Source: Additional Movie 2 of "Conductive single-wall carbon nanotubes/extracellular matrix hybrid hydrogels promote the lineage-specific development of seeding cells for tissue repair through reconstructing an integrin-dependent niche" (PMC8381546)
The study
The authors mix single-wall carbon nanotubes into a hydrogel made from decellularized rat heart extracellular matrix, and test this hybrid hydrogel as a scaffold for cardiac cells and for rat brown adipose-derived stem cells (BADSCs), in culture and in infarcted rat hearts.

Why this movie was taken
It belongs to the part on building 2D and 3D tissues from adult stem cells. It is cited for the 3D tissue: BADSCs suspended in hybrid hydrogel with 1 mg/mL nanotubes (HH1), gelled in a 24- or 48-well plate over agarose holding capillary glass tubes that fix the tissue, then cultured. Single colour view of one well of a plate; no fluorescent marker is mentioned. The well's position in the picture differs between the first and last frames, so the camera or plate may have moved. Exact culture day, frame interval and scale are not given; no clock or scale bar is visible.

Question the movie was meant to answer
Does the engineered 3D tissue show any visible movement of its own, and if so, where and with what pattern in time?

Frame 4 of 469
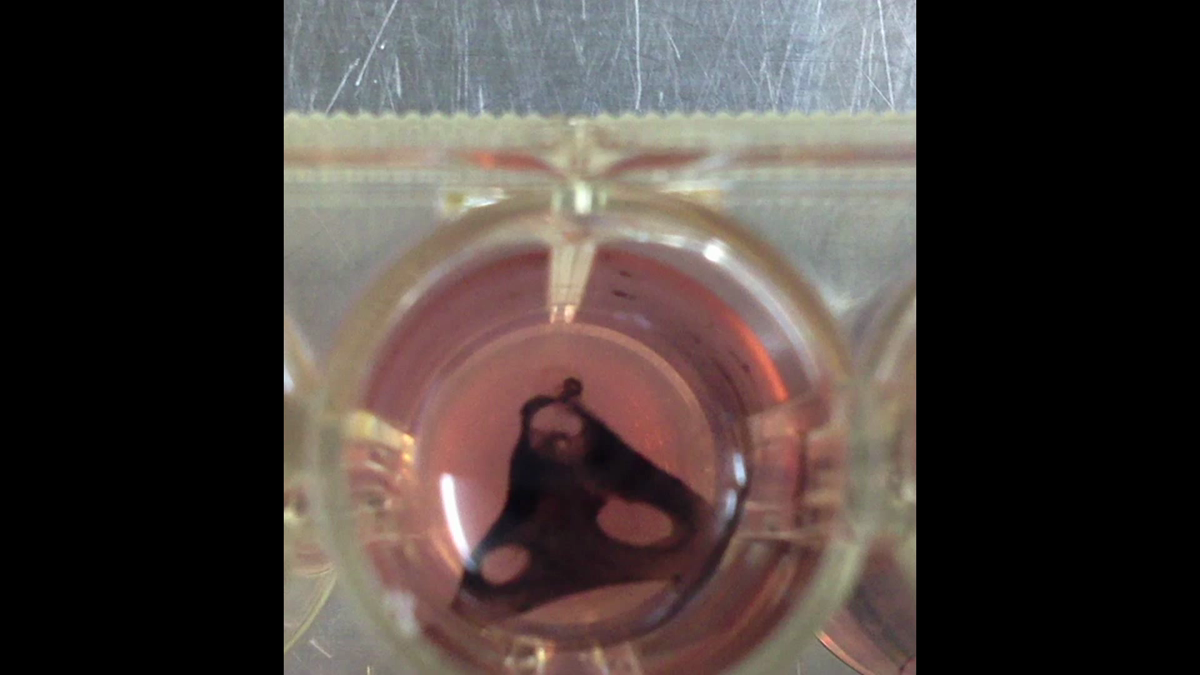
The system is a centimetre-scale or smaller piece of engineered tissue: brown adipose-derived stem cells embedded in heart-derived extracellular matrix threaded with carbon nanotubes. In other work, some of these cells become cardiomyocytes. Such cells fire calcium transients that drive actin–myosin shortening, and gap junctions such as connexin 43 can spread the excitation so that many cells pull together. Nanotubes may help by stiffening the matrix and carrying charge between cells. The movie asks whether enough cells have matured and coupled to move the whole construct without any mention of pacing.

At this moment the tissue is a cohesive, roughly triangular sheet in medium, with an opening near each corner, probably where glass capillaries anchor or anchored it. Its sides draw inward between corners, most clearly along the lower edge, as expected when cells pull on matrix fibres and compact a gel held at fixed points. That slow traction needs no cardiac differentiation, since fibroblast-like cells do it too, and casting could contribute to the shape. The construct is nearly opaque, mostly from light-absorbing nanotubes, so darkness reports gel thickness and compaction more than cell number; the upper arms look denser than the lower sheet. One still frame cannot show beating. Real contraction should deform the openings or edges relative to each other, repeatedly, whereas camera motion would shift tissue and well together.

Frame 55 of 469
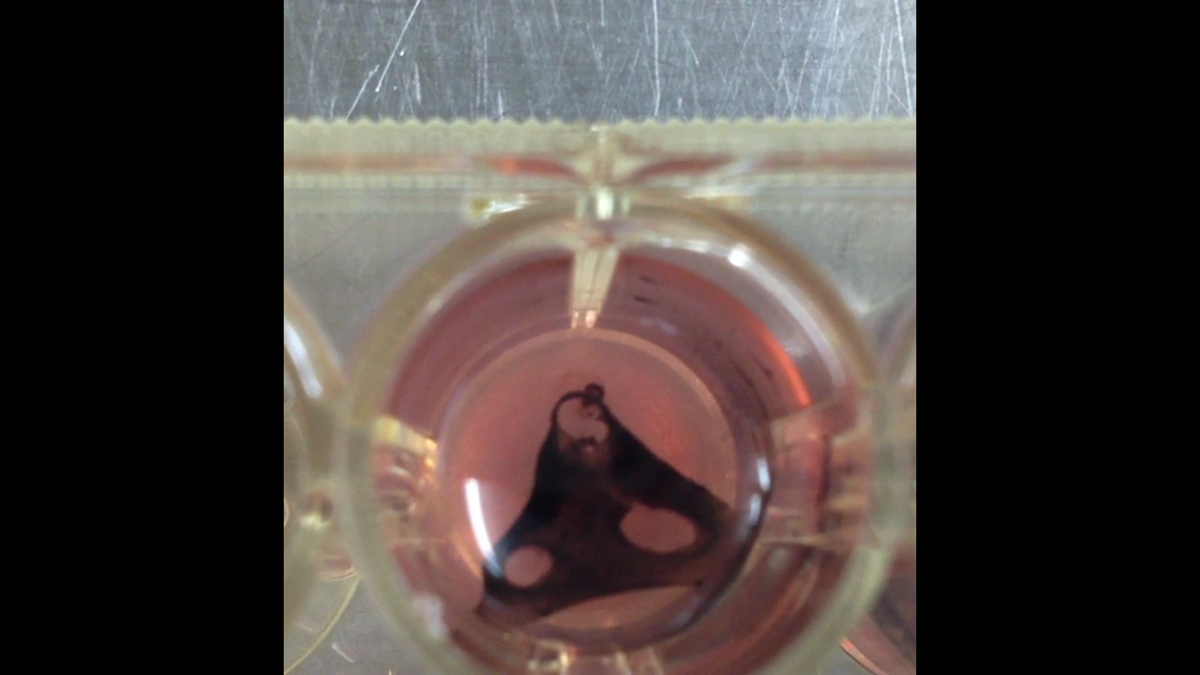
The tissue is beating. It is already shortened at frame 4 and shortens again near frames 14, 23, 32, 41 and 50, springing back each time, so six twitches fall about 9 to 10 frames apart. In each one the crest of the apical strand is drawn toward the tissue body, the strand folds, the apical opening loses about a quarter of its height or more, and the apical knob is left standing clear. The strand is a thin, smooth arch again between beats, as at frame 55.

The movement is not confined to the apex. With every beat the smaller lower opening narrows and its corner shifts toward the lower edge of the tissue; the larger opening shifts the same way by less. The well rim does not share this rhythm, so it cannot be camera drift.

Such repeated, reversible shortening probably reflects cardiomyocyte-like cells in which each calcium rise drives a brief actin–myosin pull, after which the elastic matrix restores the shape. Slow gel compaction cannot do this, and moving medium would hardly keep such time. No pacing electrode is in view, so the rhythm appears spontaneous. The thin strand probably moves most because it resists least; it need not hold the most active cells.

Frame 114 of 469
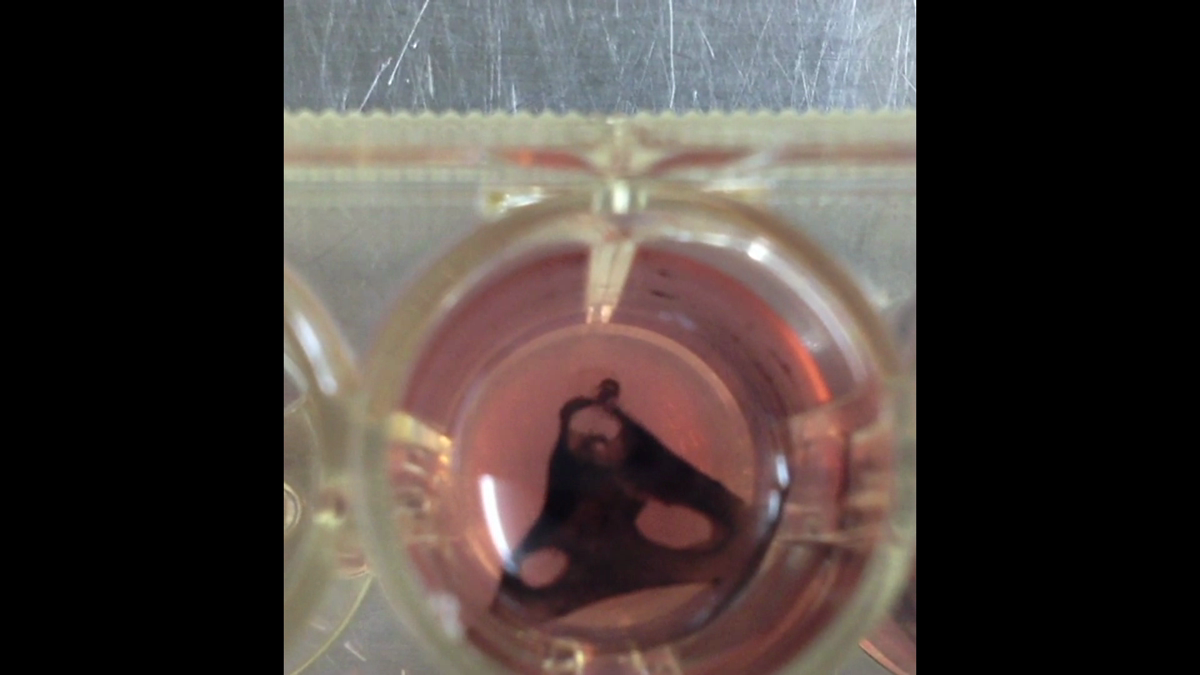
The tissue keeps its rhythm, shortening seven more times, near frames 59, 68, 78, 87, 96, 105 and 114, with a full return to the arch between beats; frame 94, for example, is a relaxed moment and 96 the next twitch. Frame 114 is caught at peak shortening: the crest is drawn toward the tissue body, the free shoulder of the strand bulges outward, and the knob stands clear on a short neck. The spacing of 9 to 10 frames is the same as before, which favours one steadily firing pacemaker, probably cells that depolarise spontaneously and recruit coupled neighbours.

Both outer edges next to the apex draw inward with each beat and the body of the sheet shifts toward its lower edge, most at the smaller opening and least at the outer corner beside the larger one. The smaller opening loses about a tenth of its area and tilts into a narrower oval; the larger one narrows only slightly. A pull that reaches the sheet as well as the strand fits contraction across much of the construct, although matrix could also carry the tension of a few active regions to passive ones.

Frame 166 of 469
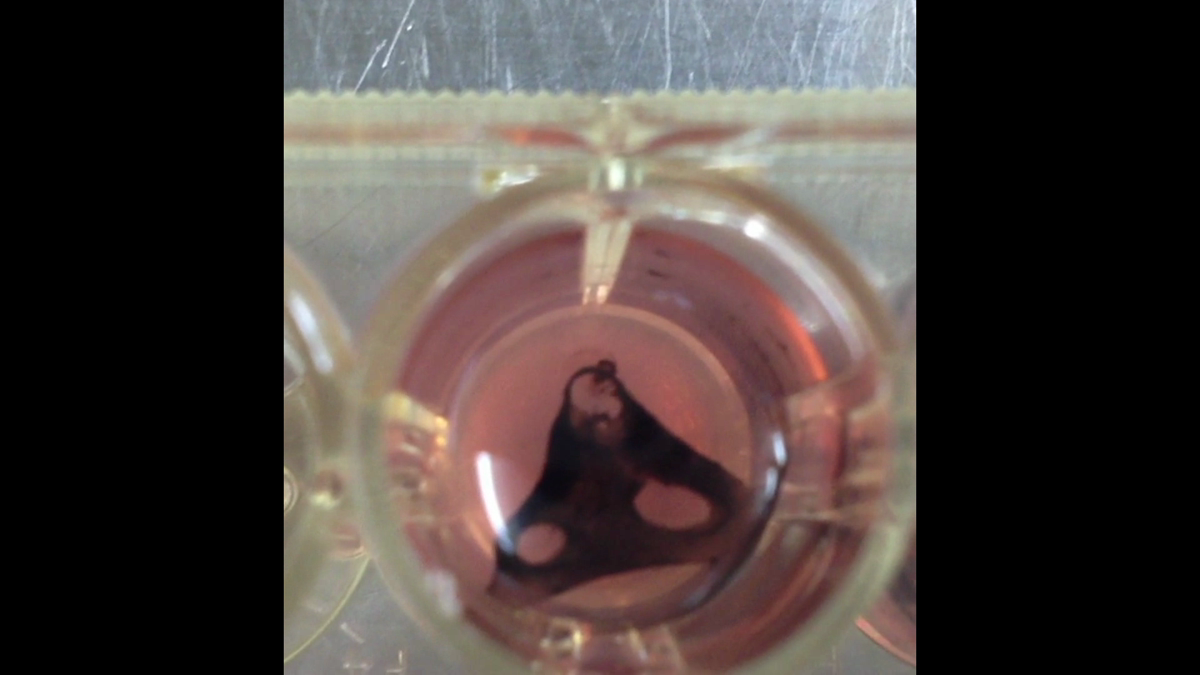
The tissue continues to beat, with five further shortenings near frames 124, 133, 142, 151 and 161, and frame 166 falls in the relaxed phase: the strand is a thin arch, its inner tag is exposed and its crest meets the apical knob. It regains nearly the same curve after every beat, as expected if stretched elastic matrix restores it once actin–myosin tension falls, with little lasting deformation.

The smaller lower opening rounds up again and its corner returns in step with the apex, and the larger opening drifts back too, so the whole sheet relaxes together. The well shifts strongly in the picture near the end of this interval without changing the beat interval, which argues against plate or camera motion, or stirred medium, as the driver. The shared timing at apex and smaller-opening corner fits electrically coupled cells, but tension passing through the gel would also move them together.

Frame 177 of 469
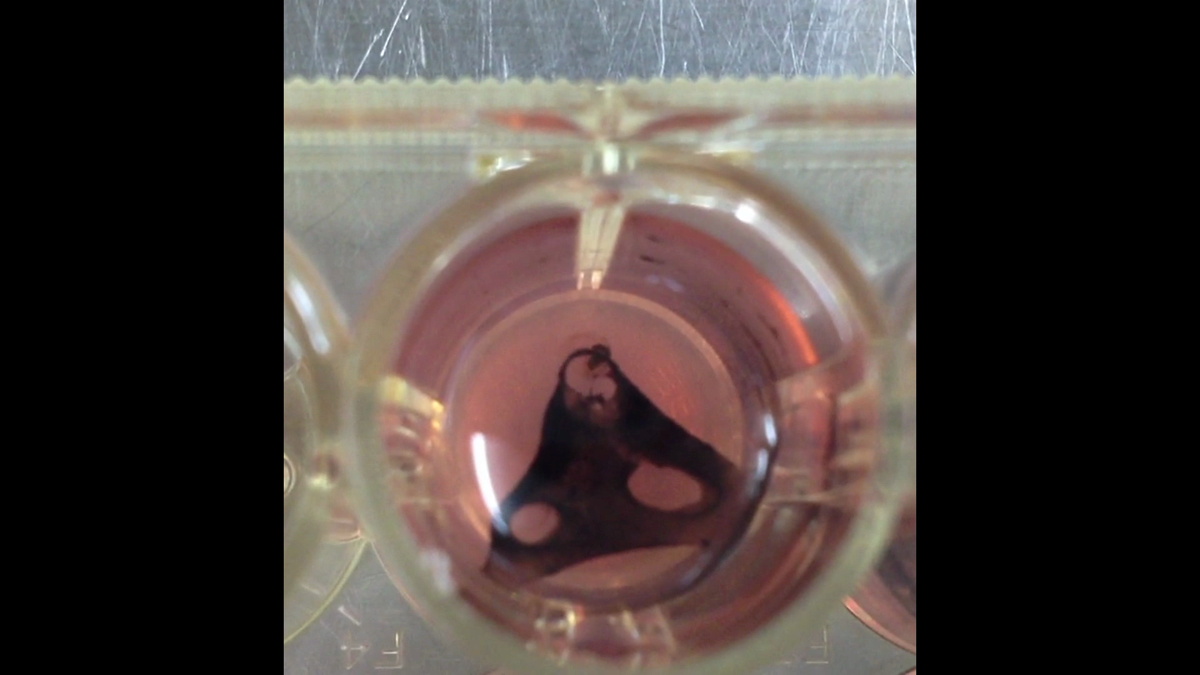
The tissue completes one twitch, seen here almost frame by frame. The strand is a smooth arch touching the knob at frame 168. At 169 it is blurred and dropping, and by 170 its crest lies toward the tissue body, the apical opening has lost about a quarter of its height and the knob stands clear on its neck. The crest is already rising at 171, and the arch is nearly restored by 175 and complete by 177.

Shortening within about two frames followed by slower recovery resembles a cardiac twitch: calcium release quickly engages actin–myosin, then calcium is cleared while stretched matrix pulls the strand back. That points to beating cardiomyocyte-like cells rather than gel traction or drifting medium, although this movie shows no cell identity or calcium.

The rest of the sheet takes part. From 169 to 171 the smaller lower opening narrows and slides toward the lower edge, with its corner's outer margin briefly straight, and the body and larger opening follow; they are still drifting back after the strand has recovered. The strand is thin and springs back fast, whereas the thicker sheet relaxes slowly.

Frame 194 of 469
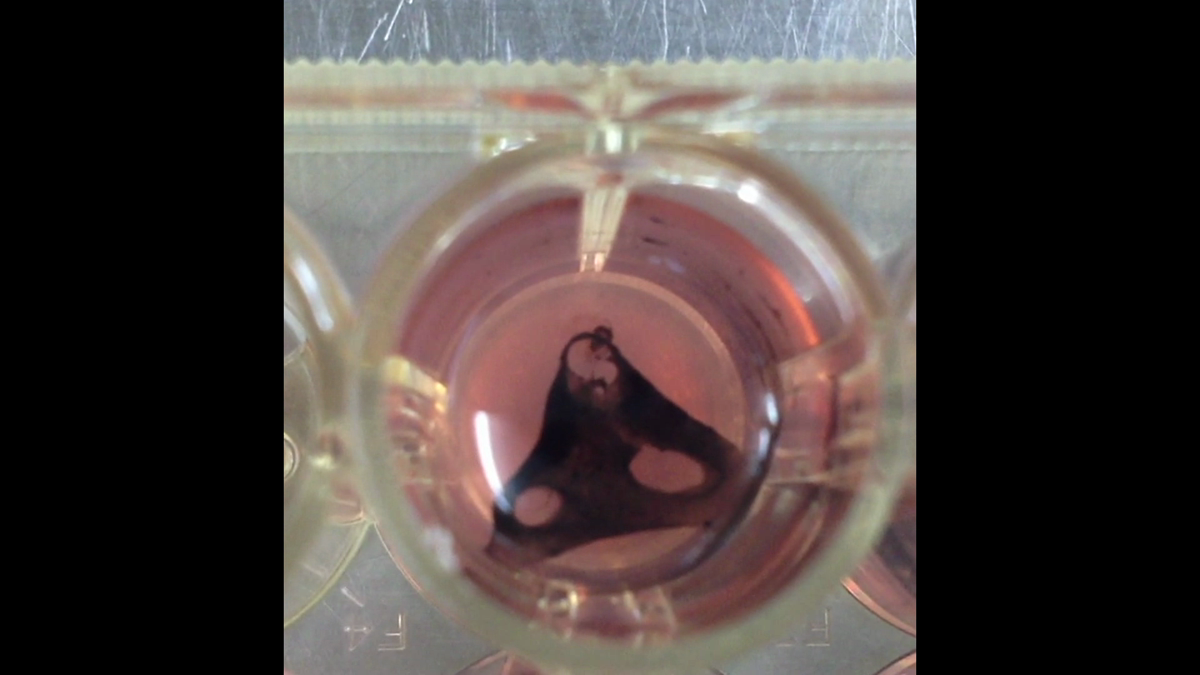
The tissue twitches twice more, at about frames 179 and 188, keeping the 9-frame rhythm. The strand leaves its arch after frame 177, is folded at 179 with the knob clear on its neck, still partly flattened at 180, and arched again by 183. At 188 it is strongly folded, then nearly arched by 191 and fully by 194.

Such regular recurrence favours cardiomyocyte-like cells that depolarise spontaneously, with each calcium rise driving a brief actin–myosin pull and the matrix restoring the strand. If filmed at about 30 frames per second, the rate would be roughly 3 per second, but the frame rate is unknown. For comparison, engineered tissue from rat heart cells beats spontaneously at 4.4–4.6 per second under adrenaline, in bursts separated by pauses of 30–40 seconds (PMC4160570).

The smaller lower opening narrows and its corner moves in both beats, with a smaller shift of the larger opening, so shortening again involves the sheet as well as the apex.

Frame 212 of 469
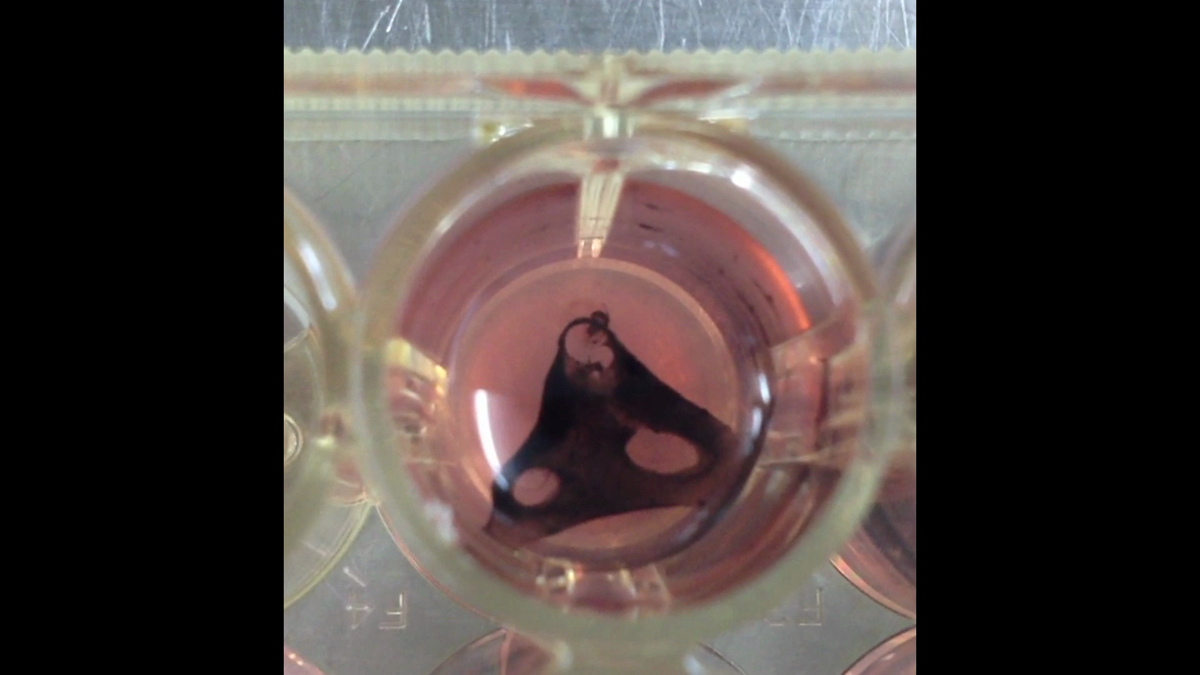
The tissue keeps beating at the same pace, shortening twice more, near frames 197–198 and 206–207. The strand is caught in motion at 197, with its crest lowered and the opening flattened, and is arched again by 200. It is folded at 206, nearly arched by 209 and fully by 212. The folds reach nearly the same depth as in the earlier beats, so the whole set of active cells seems to be recruited each time, which points to a steady pacemaker driving coupled neighbours.

The adjoining shoulder of the longer arm draws inward in the same beats and is among the fastest-moving parts, so the arm probably contracts too, although the strand could also tug it. The smaller lower opening narrows and the larger one shifts toward the lower edge a little later than the apex folds. That delay may be excitation spreading, but a heavy, viscous sheet pulled by its thinner parts would lag in the same way, so movement alone does not demonstrate conduction.

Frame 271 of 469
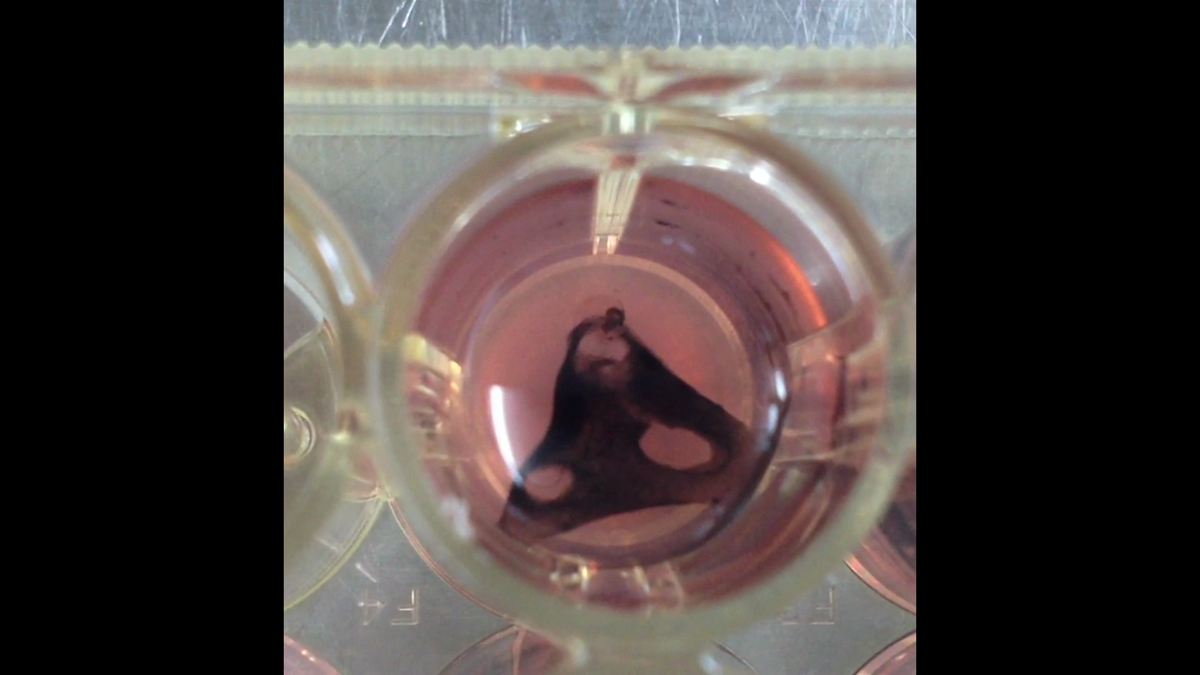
The tissue beats seven times in this interval without a pause, near frames 216, 225, 235, 244, 253, 262 and 271, so frame 271 catches one more ordinary twitch. The strand's crest has dropped toward the tissue body and the apical opening has flattened, while the knob stays in place relative to the well. Between beats the strand returns to its arch, as at 220 and 270. The unbroken run, with 9 or 10 frames between beats and similar depth each time, fits a stable spontaneous pacemaker and calcium handling that keeps up with the rate.

At 271 the strand and the upper outer edge of the longer arm are doubled or blurred because they move fastest just as shortening begins. The smaller lower opening is starting to flatten, and by the peak of each beat it has narrowed and shifted with its corner. The larger opening moves less and slightly later. Movement therefore spans the sheet, strongest at the thin apex and the smaller-opening corner and weakest at the outer corner beside the larger opening, which probably acts as an anchor.

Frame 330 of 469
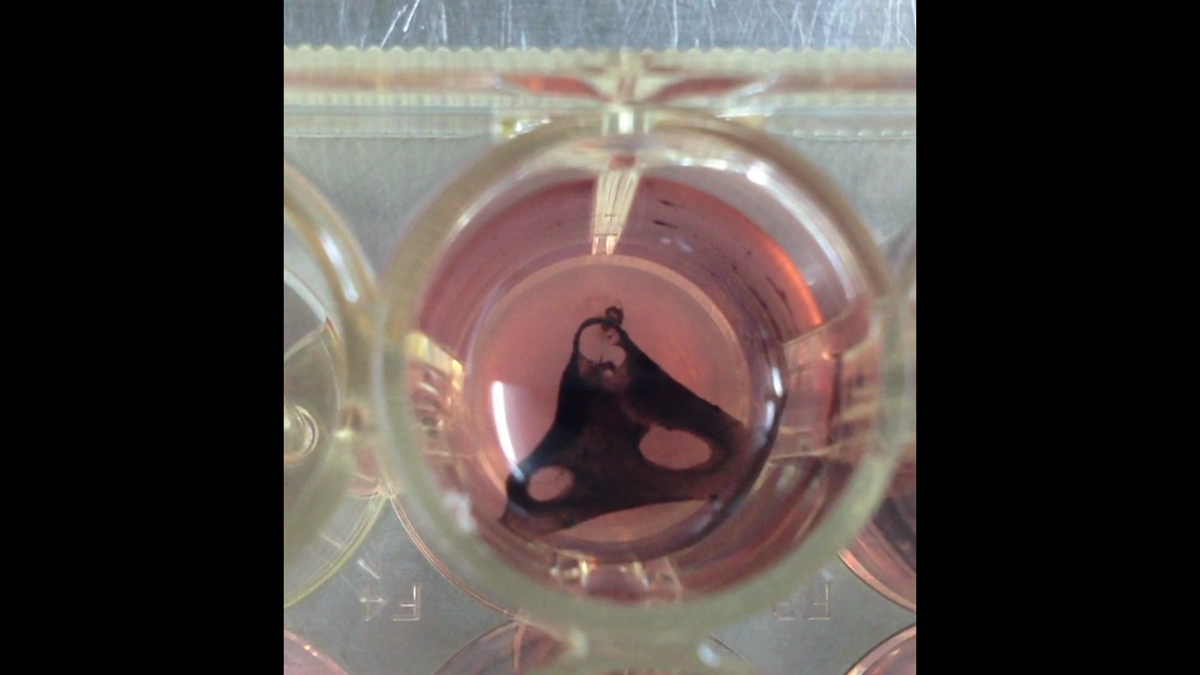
The tissue completes the twitch of frame 271 within about four frames and then beats six more times, near frames 281, 290, 300, 309, 318 and 327, before frame 330 catches the recovery of the last one. By 330 the apical opening is tall again and its inner tag exposed, probably as calcium is cleared, actin–myosin lets go and stretched matrix restores the strand.

The corner beside the smaller lower opening moves in every beat. As shortening begins, at 271 and again at 280, its outer margin pulls straight; within one or two frames the opening becomes a narrower, tilted oval, the corner slides toward the lower edge and a rounded lobe with a notch reappears. The opening then rounds up slowly until the next beat. This repeats in step with the apex, so it is tissue deformation rather than glare. Either cells at this corner contract with those at the apex, or tension runs along the free edge between them. The larger opening shifts less and narrows only slightly, as expected in a broad, thick part of the sheet.

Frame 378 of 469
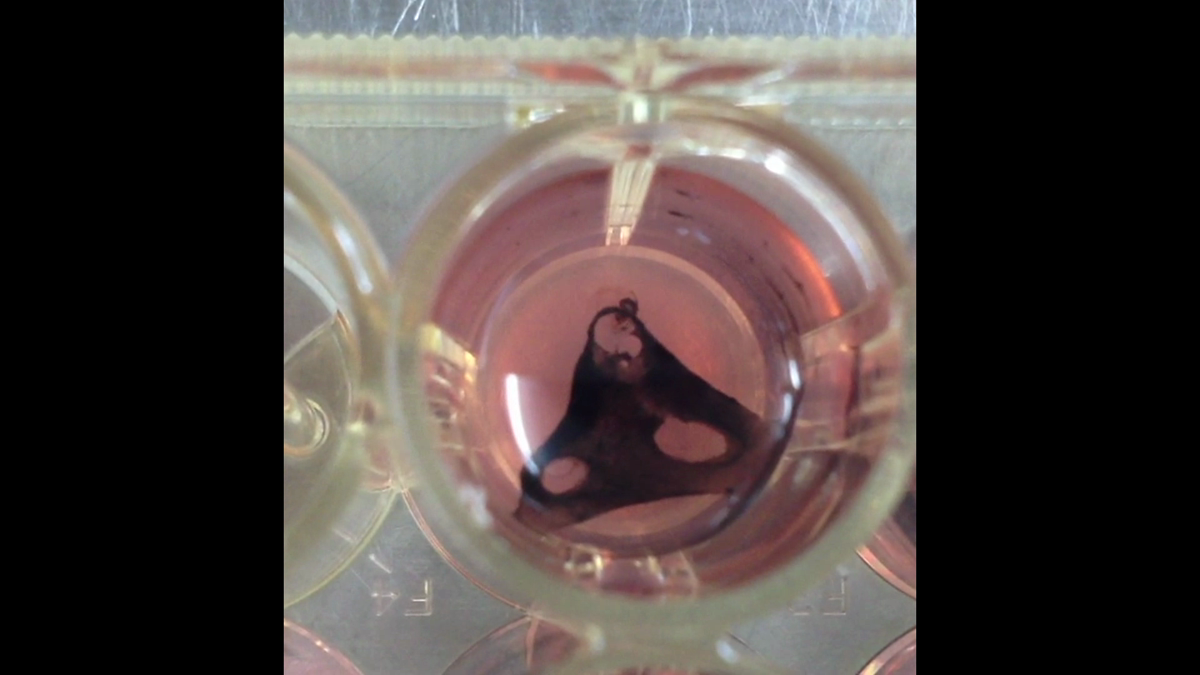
The tissue goes on beating evenly, with five shortenings near frames 337, 346, 355, 365 and 374. Each has the same course: the strand blurs and drops within one or two frames, as from 335 to 337, then rises over the next several, so that by 340 it is an arch again. At 346 it is clearly pulled down with the knob clear on its neck, at 354 it is a tall arch touching the knob, and at 355 it is already dropping once more. Frame 378 follows a beat by about four frames, with the arch nearly restored.

Fast onset and slower recovery in every cycle fit rapid calcium release followed by slower calcium clearance and elastic recoil. The smaller lower opening narrows with each beat and the larger one is carried toward the lower edge, both in step with the apex. Shortening has not weakened visibly over the run, so the cells show no sign of fatigue or failing excitation, though the energy supply and calcium themselves are not reported here.

